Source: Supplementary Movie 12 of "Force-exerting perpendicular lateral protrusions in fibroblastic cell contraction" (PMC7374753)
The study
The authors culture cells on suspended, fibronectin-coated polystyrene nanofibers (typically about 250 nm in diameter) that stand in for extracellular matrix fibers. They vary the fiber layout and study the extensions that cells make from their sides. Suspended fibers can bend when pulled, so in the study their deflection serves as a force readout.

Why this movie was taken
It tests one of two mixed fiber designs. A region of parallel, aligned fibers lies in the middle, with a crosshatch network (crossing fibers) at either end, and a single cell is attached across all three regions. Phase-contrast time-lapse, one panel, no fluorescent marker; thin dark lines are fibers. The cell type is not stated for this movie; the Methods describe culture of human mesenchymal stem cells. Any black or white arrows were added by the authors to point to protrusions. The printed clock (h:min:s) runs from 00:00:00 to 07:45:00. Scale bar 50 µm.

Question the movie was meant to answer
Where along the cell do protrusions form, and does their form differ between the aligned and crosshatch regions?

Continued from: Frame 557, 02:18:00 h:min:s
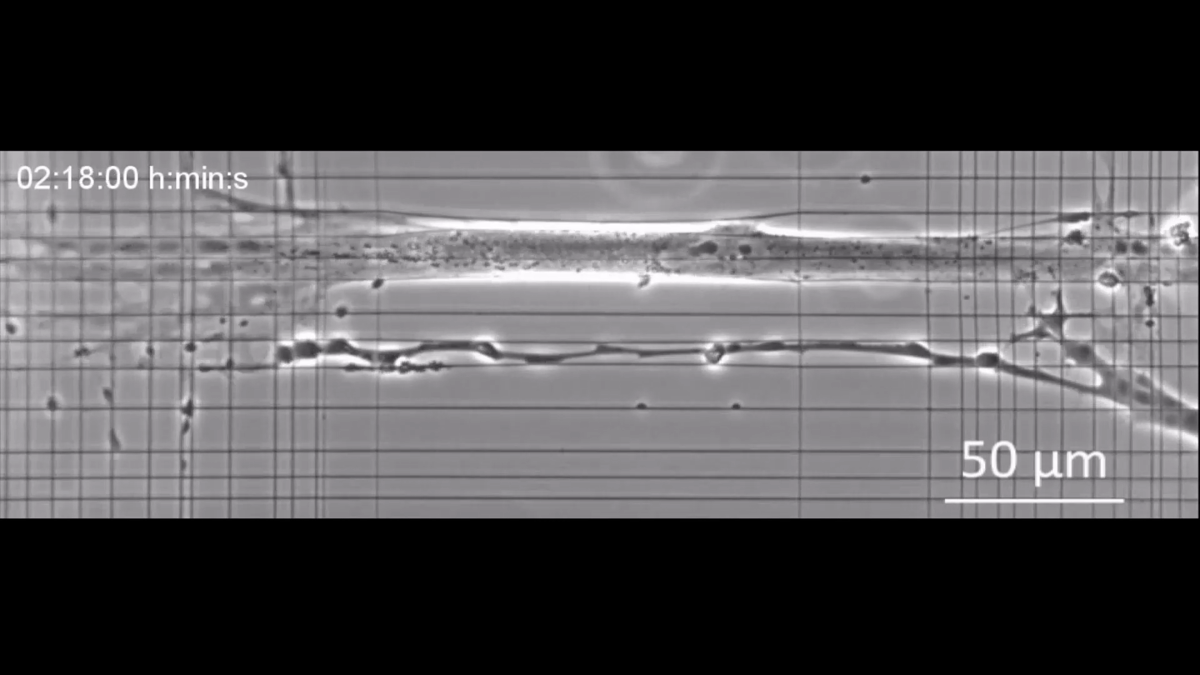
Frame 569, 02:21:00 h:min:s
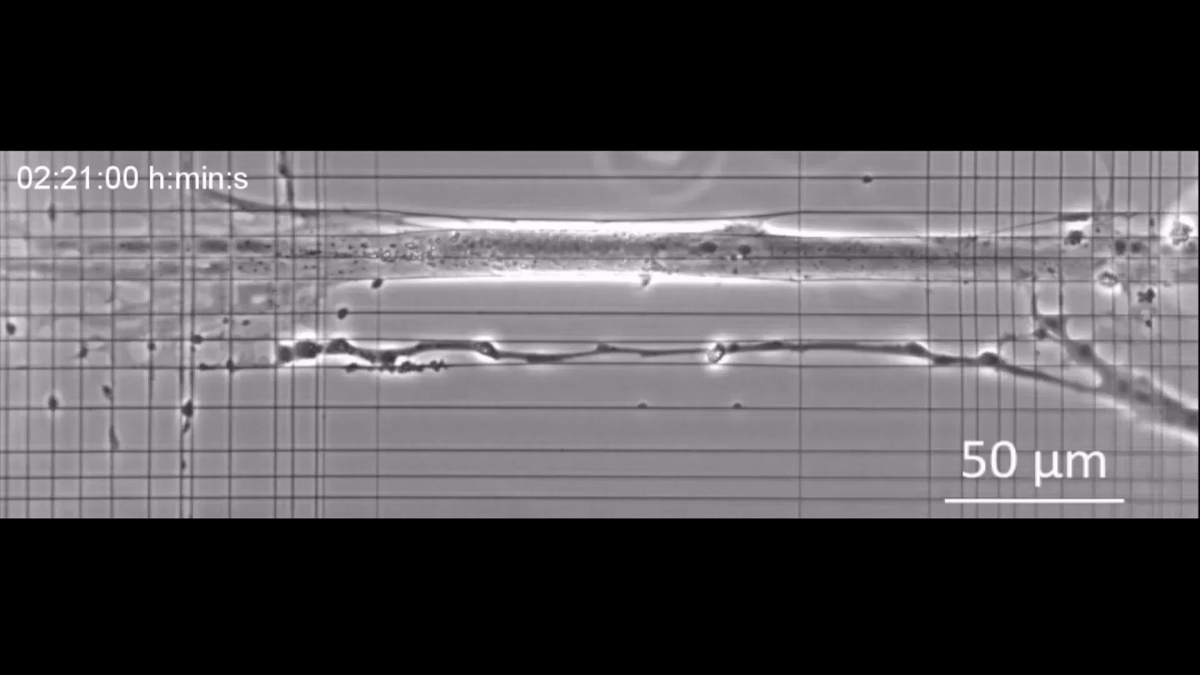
The neighboring process is turning its star-shaped hub into a two-pronged fork, favoring arms that climb crossing fibers toward the main cell. The first arm becomes thinner while still reaching toward the main cell's lower edge. On the adjacent crossing fiber, a stub swells by 139.5 min and has lengthened into a second arm by 141 min, gaining roughly 5 µm in 90 s. That speed is compatible with actin polymerization along a continuous adhesive line.

The arm along the parallel fiber fades by 139.5 min and the one slanting away from the hub thins, leaving a small bead near its end. The hub pales as membrane spans the fibers beneath the fork, so material from the hub and losing arms is probably being redistributed. The curved edge between the prongs suggests membrane tension between two anchored sides.

The main cell's bump persists without clear growth, and its upper fiber's bow is unchanged, giving no sign of added pull.

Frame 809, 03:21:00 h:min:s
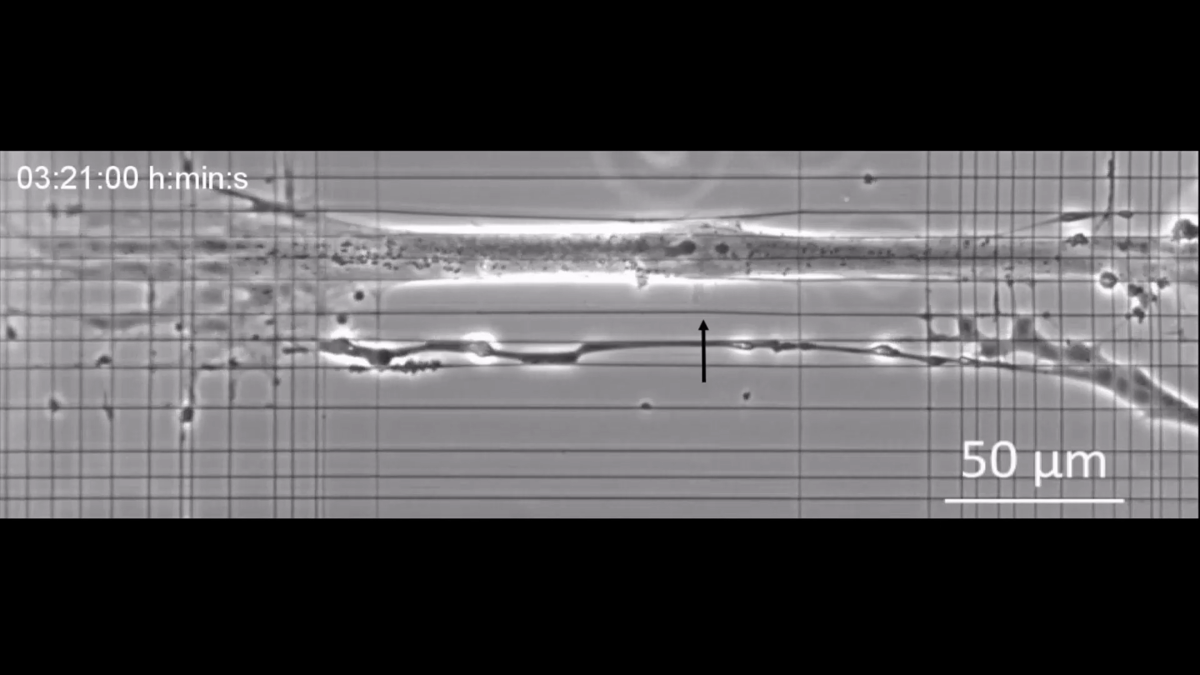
The main cell begins probing and weakly pulling across the aligned gap again, and its interior shifts along the fibers. By about 190 min a faint, thin protrusion (black arrow) bridges from its lower flank, directly below the nucleus, to the next fiber, which bows about 0.6 µm toward the cell. By 201 min the protrusion looks shorter and blurrier but most of the bow remains, so release is not established.

Two dark bodies, probably nucleoli because they lie inside a pale oval, move about 6 µm left, mostly after 160 min. The upper-edge bump travels with them but lies outside the oval's outline, so it is probably a thin layer of cytoplasm carried over the nucleus, rather than an early protrusion as I suggested. At the left crosshatch, arched, thin-edged webbing hangs down several crossing fibers from about 193 min (white arrow), a broader form than the single strand over the gap.

The neighbor's fork reaches toward the main cell until about 160 min, then shortens. Its webs spread sideways instead, forming thick columns along several crossing fibers with arched openings between them. Its cord's far end retracts roughly 11 µm toward this crosshatch as beads shift and flatten, probably because rear adhesions yield to actomyosin pull.

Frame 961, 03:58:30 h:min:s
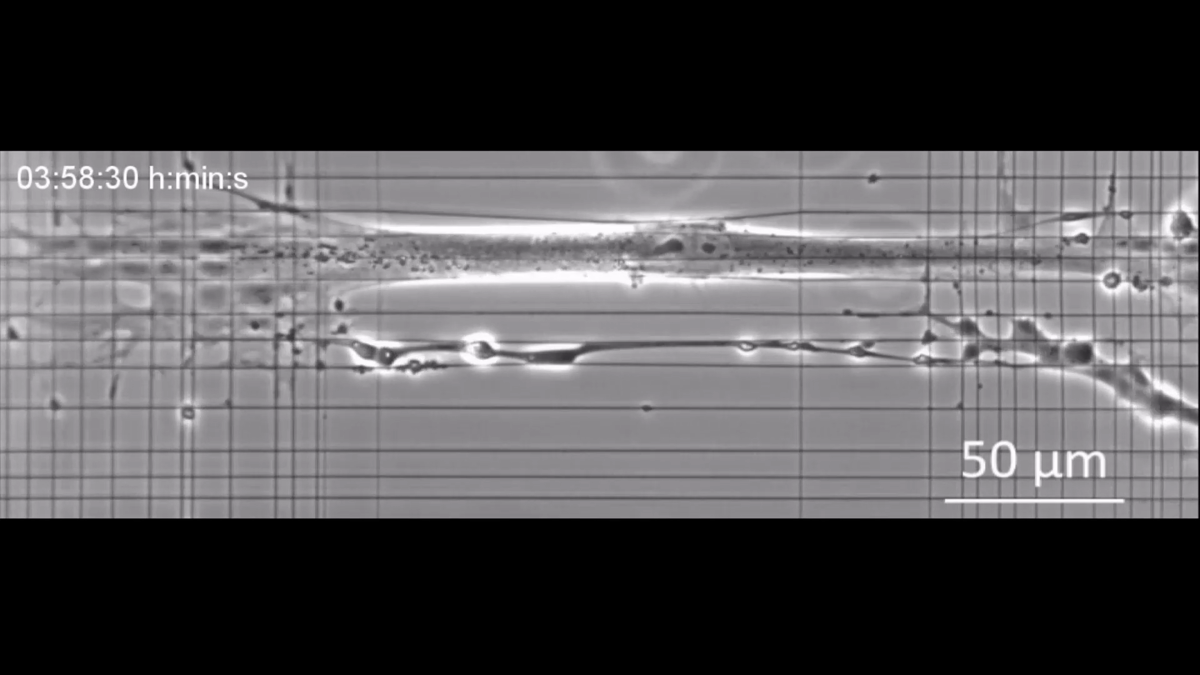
The main cell shifts its contents toward the left crosshatch while giving up its lower attachments. The nucleoli and upper-edge bump move another 4 µm or so left together, and nearby granules drift the same way. In the aligned zone, the arrowed protrusion thickens, slants and pulls the next fiber about 1 µm toward the cell by about 214 min; by 218 min it has recoiled to a stub on the flank and the bow has halved, and by 226 min the strand is lost and the fiber straight. That contact bore load and then failed.

At the left crosshatch border, a thin, curved-edged sheet below the main cell narrows into a slanted strand by 220–232 min. The strand is gone by 238 min and the sheet's edge lies farther left, probably as adhesions released and actomyosin drew membrane back. The neighbor's cord end also retracts, by roughly 8 µm.

At the right crosshatch, the neighbor's webs thicken and merge. A small dark fragment slides about 14 µm along a parallel fiber, away from the webs, between about 220 and 228 min, then stops. From about 231 min a thin process runs from the webs to the intersection and turns roughly 20 µm along the same fiber toward it, mostly within six to eight minutes, suggesting that intersections let protrusions change tracks.

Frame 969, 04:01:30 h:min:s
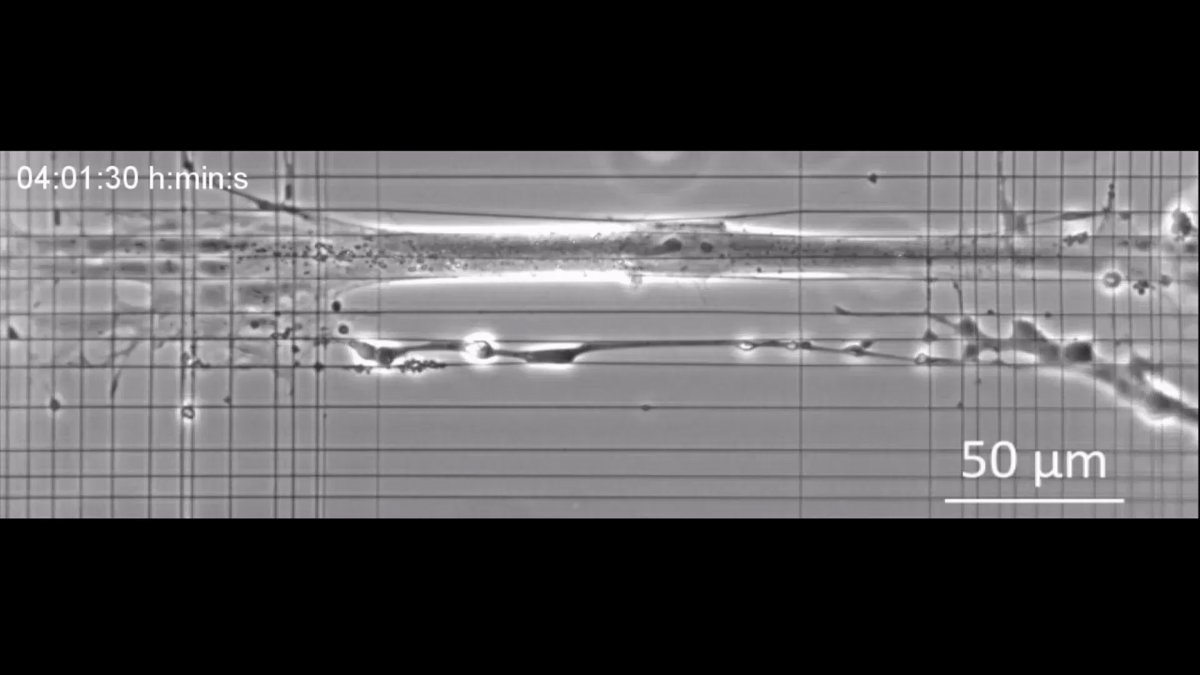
The neighboring process's newest protrusion reaches the small dark fragment lying on its fiber and seems to engage it. The process advances about 3 µm more along the parallel fiber and meets the fragment by 240 min. Over the next 90 s the fragment changes from a low, rounded speck into a thin, tapered spike, tilted off the fiber into the gap toward the main cell and reaching about 3 µm past its old position. The stretch of process behind it also thins. Probably the tip bound and swung or pushed the fragment, though the fragment could have fused with the tip and become its growing end; phase contrast cannot tell these apart. No new attachment is visible.

The webs at the crossing fibers behind it hold their shape, so this growth needs no wholesale rearrangement of its base. In the cord's far end, a small bright inclusion fades without clear further retraction.

The main cell shows at most a faint strand below its nucleus. Its nucleoli barely move, its granules mostly jostle locally, and neither neighboring fiber changes its bow, so the leftward shift is slow compared with protrusion turnover.

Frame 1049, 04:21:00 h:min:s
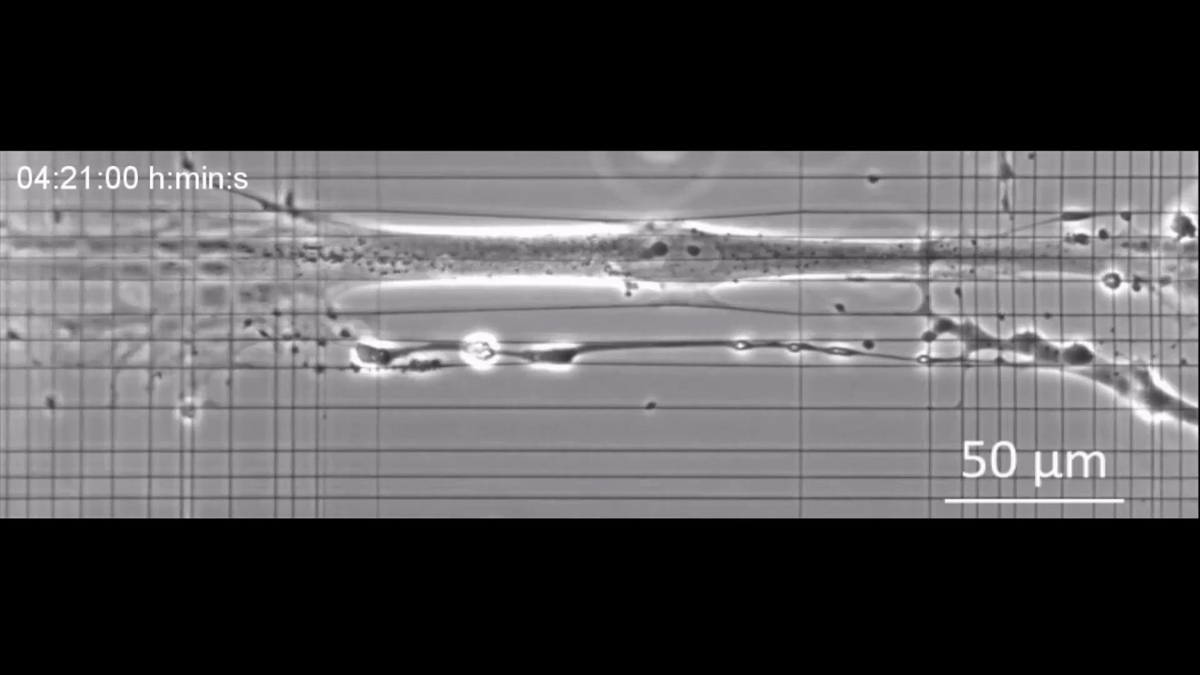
The main cell now converts an aligned-zone strand into a pulling sheet. A faint strand below the nucleus reaches the next fiber by about 244 min (black arrow) and broadens through several fine strands; by 261 min it is a pale web with curved edges. Over the same time the fiber's bow toward the cell grows steadily, from about 0.5 µm to 2.3 µm, the strongest pull on it so far. Probably the first strand anchored, actin and membrane spread along the fiber, and actomyosin pulled harder as contact widened. So aligned gaps can host broad protrusions once bridged; the earlier strands perhaps failed at anchoring.

The nucleoli shift about 4 µm farther left, and the upper-edge bump becomes more peaked.

At the right crosshatch, the neighbor's process withdraws from its fiber by 247 min, leaving the dark fragment behind near where it first met it, so no lasting link had formed. Meanwhile a curved-sided bridge forms along the first crossing fiber to the main cell; by 261 min its lower shaft has thinned while dark material crosses the main cell. Its ownership is uncertain. The neighbor's webs draw into a smoother beaded process.

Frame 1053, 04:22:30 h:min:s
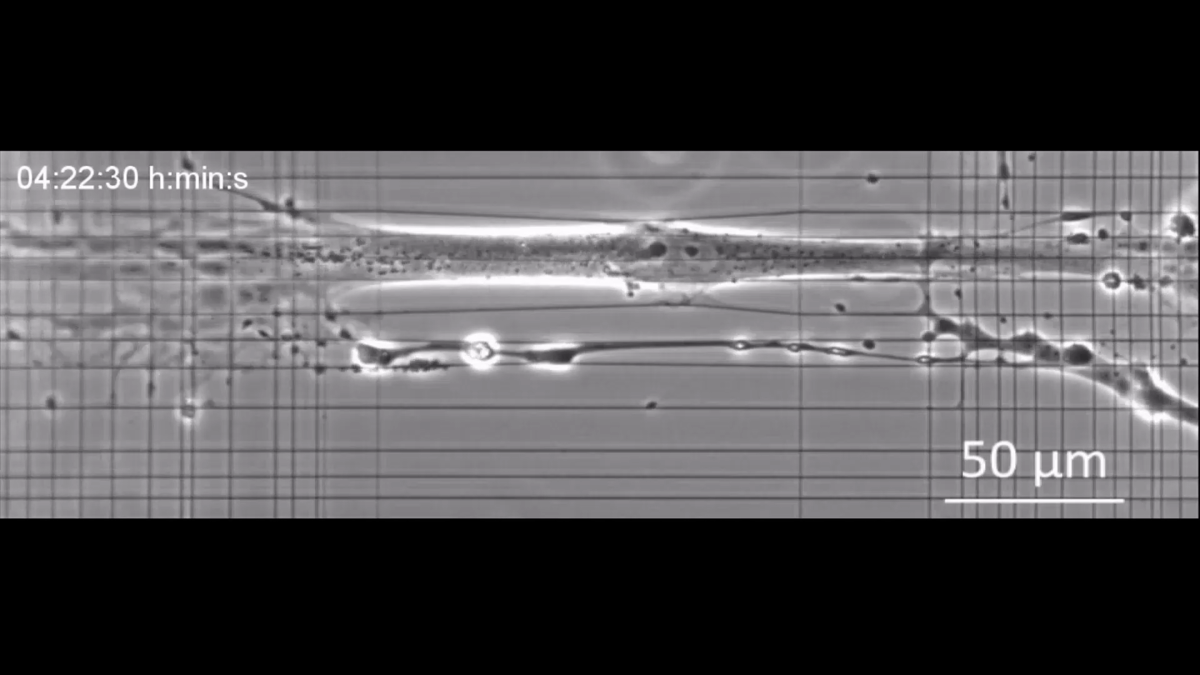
The main cell keeps its new aligned-zone bridge under load while starting to gather the web toward its anchor. Below the nuclear region, the pale sheet now shows a darker spot where it meets the next fiber and a clearer slanted strand from there to the lower flank. The fiber stays bowed by about the same amount, so the attachment holds without a measurable rise in pull. Probably actomyosin is drawing membrane into cables that run to this adhesion, though sheet folding could also darken it.

At the right crosshatch, the neighbor spans a thin, curved border between its beaded process and the fiber below, enclosing a new rounded opening, which fits the edge-first pattern seen earlier. At the left crosshatch, a slanted strand darkens, and a small dark tip shifts about 3 µm down a crossing fiber, possibly a protrusion using it as a track. The nucleoli and upper fiber barely change.

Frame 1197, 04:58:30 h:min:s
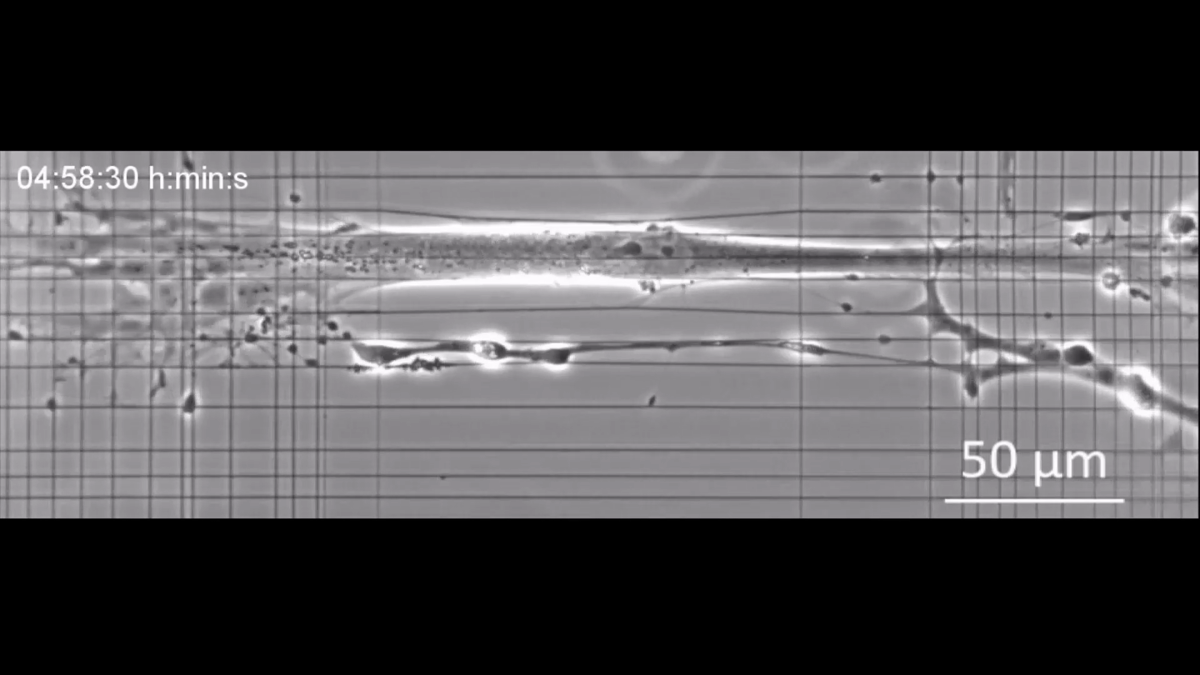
The main cell's aligned-zone web reaches its strongest pull and then lets go gradually. The next fiber's bow climbs to about 2.8 µm and holds from roughly 266 to 287 min, its peak moving left in step with the nucleus. The web then shrinks to a thin, slanted strand by 298 min and the bow falls to about 1.2 µm. The slow decline suggests contact area being lost piece by piece rather than one abrupt detachment. This contact has held longer, and pulled harder, than earlier ones. The nucleoli move roughly 7 µm left while the upper-edge bump flattens and specks in it lag behind, which fits a thin layer of cytoplasm over the nucleus.

The neighboring process concentrates its cord's contents: several beads near the cord's middle converge and by 292–298 min form one bright swelling, leaving a thin, straight tether toward the crosshatch. Probably cytoplasm moves along the strand as tension gathers it, though phase contrast cannot show fusion. At the right crosshatch, the bridge to the main cell thickens from about 274 min, and a branch descends the next crossing fibers, enclosing a window by 286 min and ending in a dark foot.

At the left crosshatch, a slanted strand above the cell is lost between 274 and 280 min, leaving a dark remnant that later lies against its edge, while faint webbing shifts among the lower crossings (arrowed at 268 min).

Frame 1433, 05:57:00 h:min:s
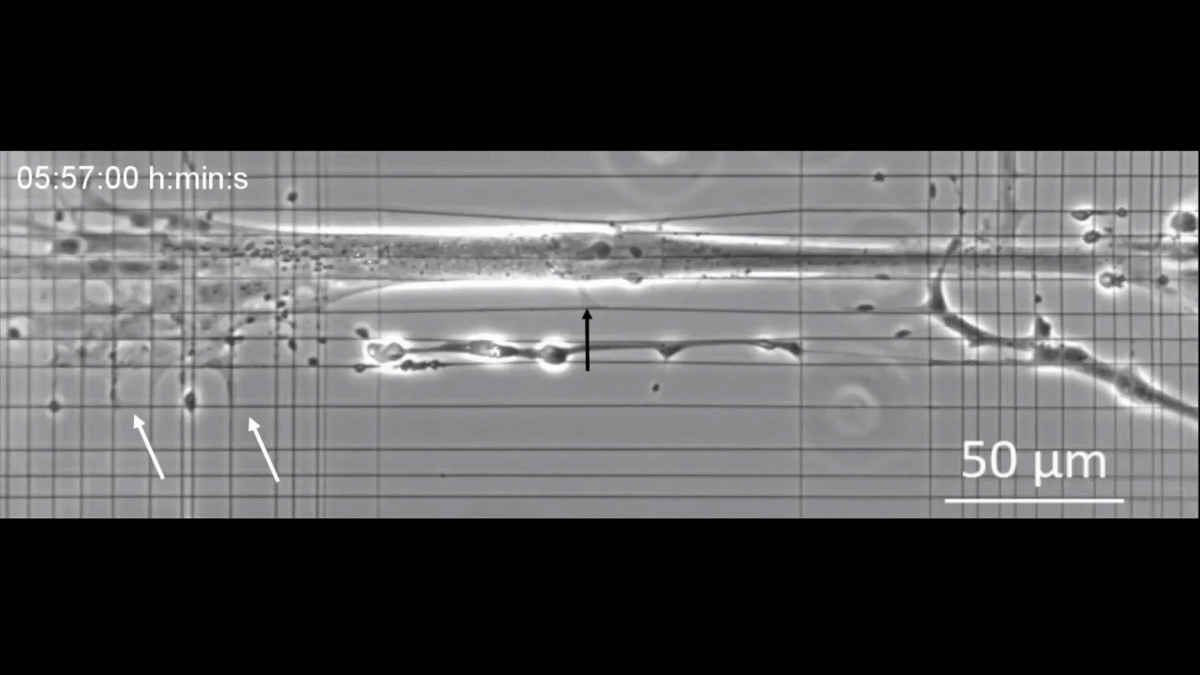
The main cell keeps moving its contents toward the left crosshatch, while its aligned-zone contacts release and reform. The nucleoli shift roughly 9 µm left and trailing granules follow. The slanted strand finishes detaching and its target fiber is nearly straight by about 307 min; the contact I called longer-held has therefore failed. A faint strand at about 330–340 min bends the fiber only about 0.3 µm and is lost. By 357 min a new, pale triangular protrusion (black arrow) stands below the nucleus, just left of the main nucleolus, and the fiber bows about 1 µm and rising, consistent with fresh attachment and pull. Above, the body parts from the bowed fiber except at short tethers, suggesting narrowing to discrete adhesions.

At the left crosshatch, thin extensions with curved webbing follow crossing fibers downward (white arrows), spanning several fibers where the aligned-zone protrusion spans one gap.

The neighbor's cord is nearly cut off: its near swelling flattens into a dark tip by 327 min, leaving only a faint tether to the crosshatch, probably a retraction fiber. The neighbor also withdraws its lower foot, raises a spur along a crossing fiber, and thins its curved bridge to the main cell.

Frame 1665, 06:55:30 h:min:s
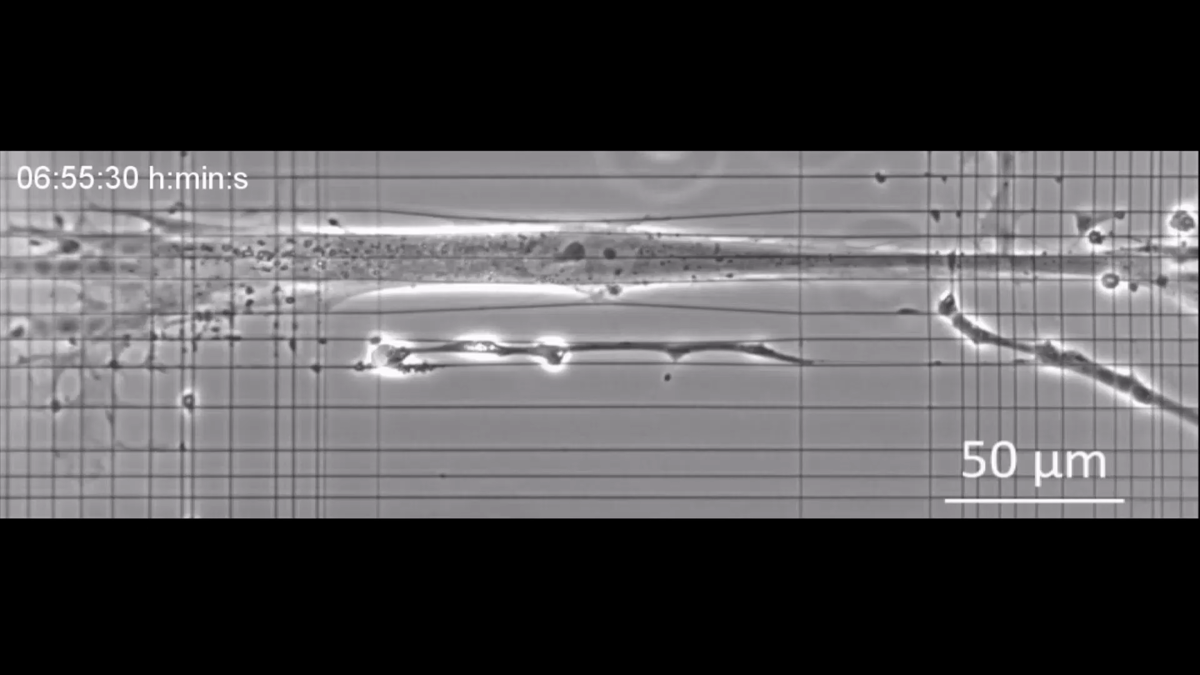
The main cell turns its new aligned-zone protrusion into a stronger, steadier anchor. The next fiber's bow reaches about 2.6 µm by 367 min and holds near that for some 50 min, to the end of this interval. Faint, pale membrane below the nucleus reaches the fiber where it bends; a dark, rounded body on the flank beside it is probably not the anchor itself, since it touches no fiber. Probably the protrusion shortened under actomyosin pull while its adhesion held. The nucleus, a clear pale oval around its nucleoli, moves about 8 µm left, and faint material again fills part of the gap to the bowed fiber above it, so the parting I noted was at least partly temporary.

At the left crosshatch, the right-hand arrowed extension is gone by about 370 min, while faint curved webbing appears farther left and lower, again favoring several-fiber sheets there.

The neighboring process strips off its side branches: its spur disappears and its bridge shrinks to a blunt tip with a faint thread. The cord's tether fades by about 396 min as its near end tapers onto the lower fiber, so the cord is probably now a severed fragment that still adheres.

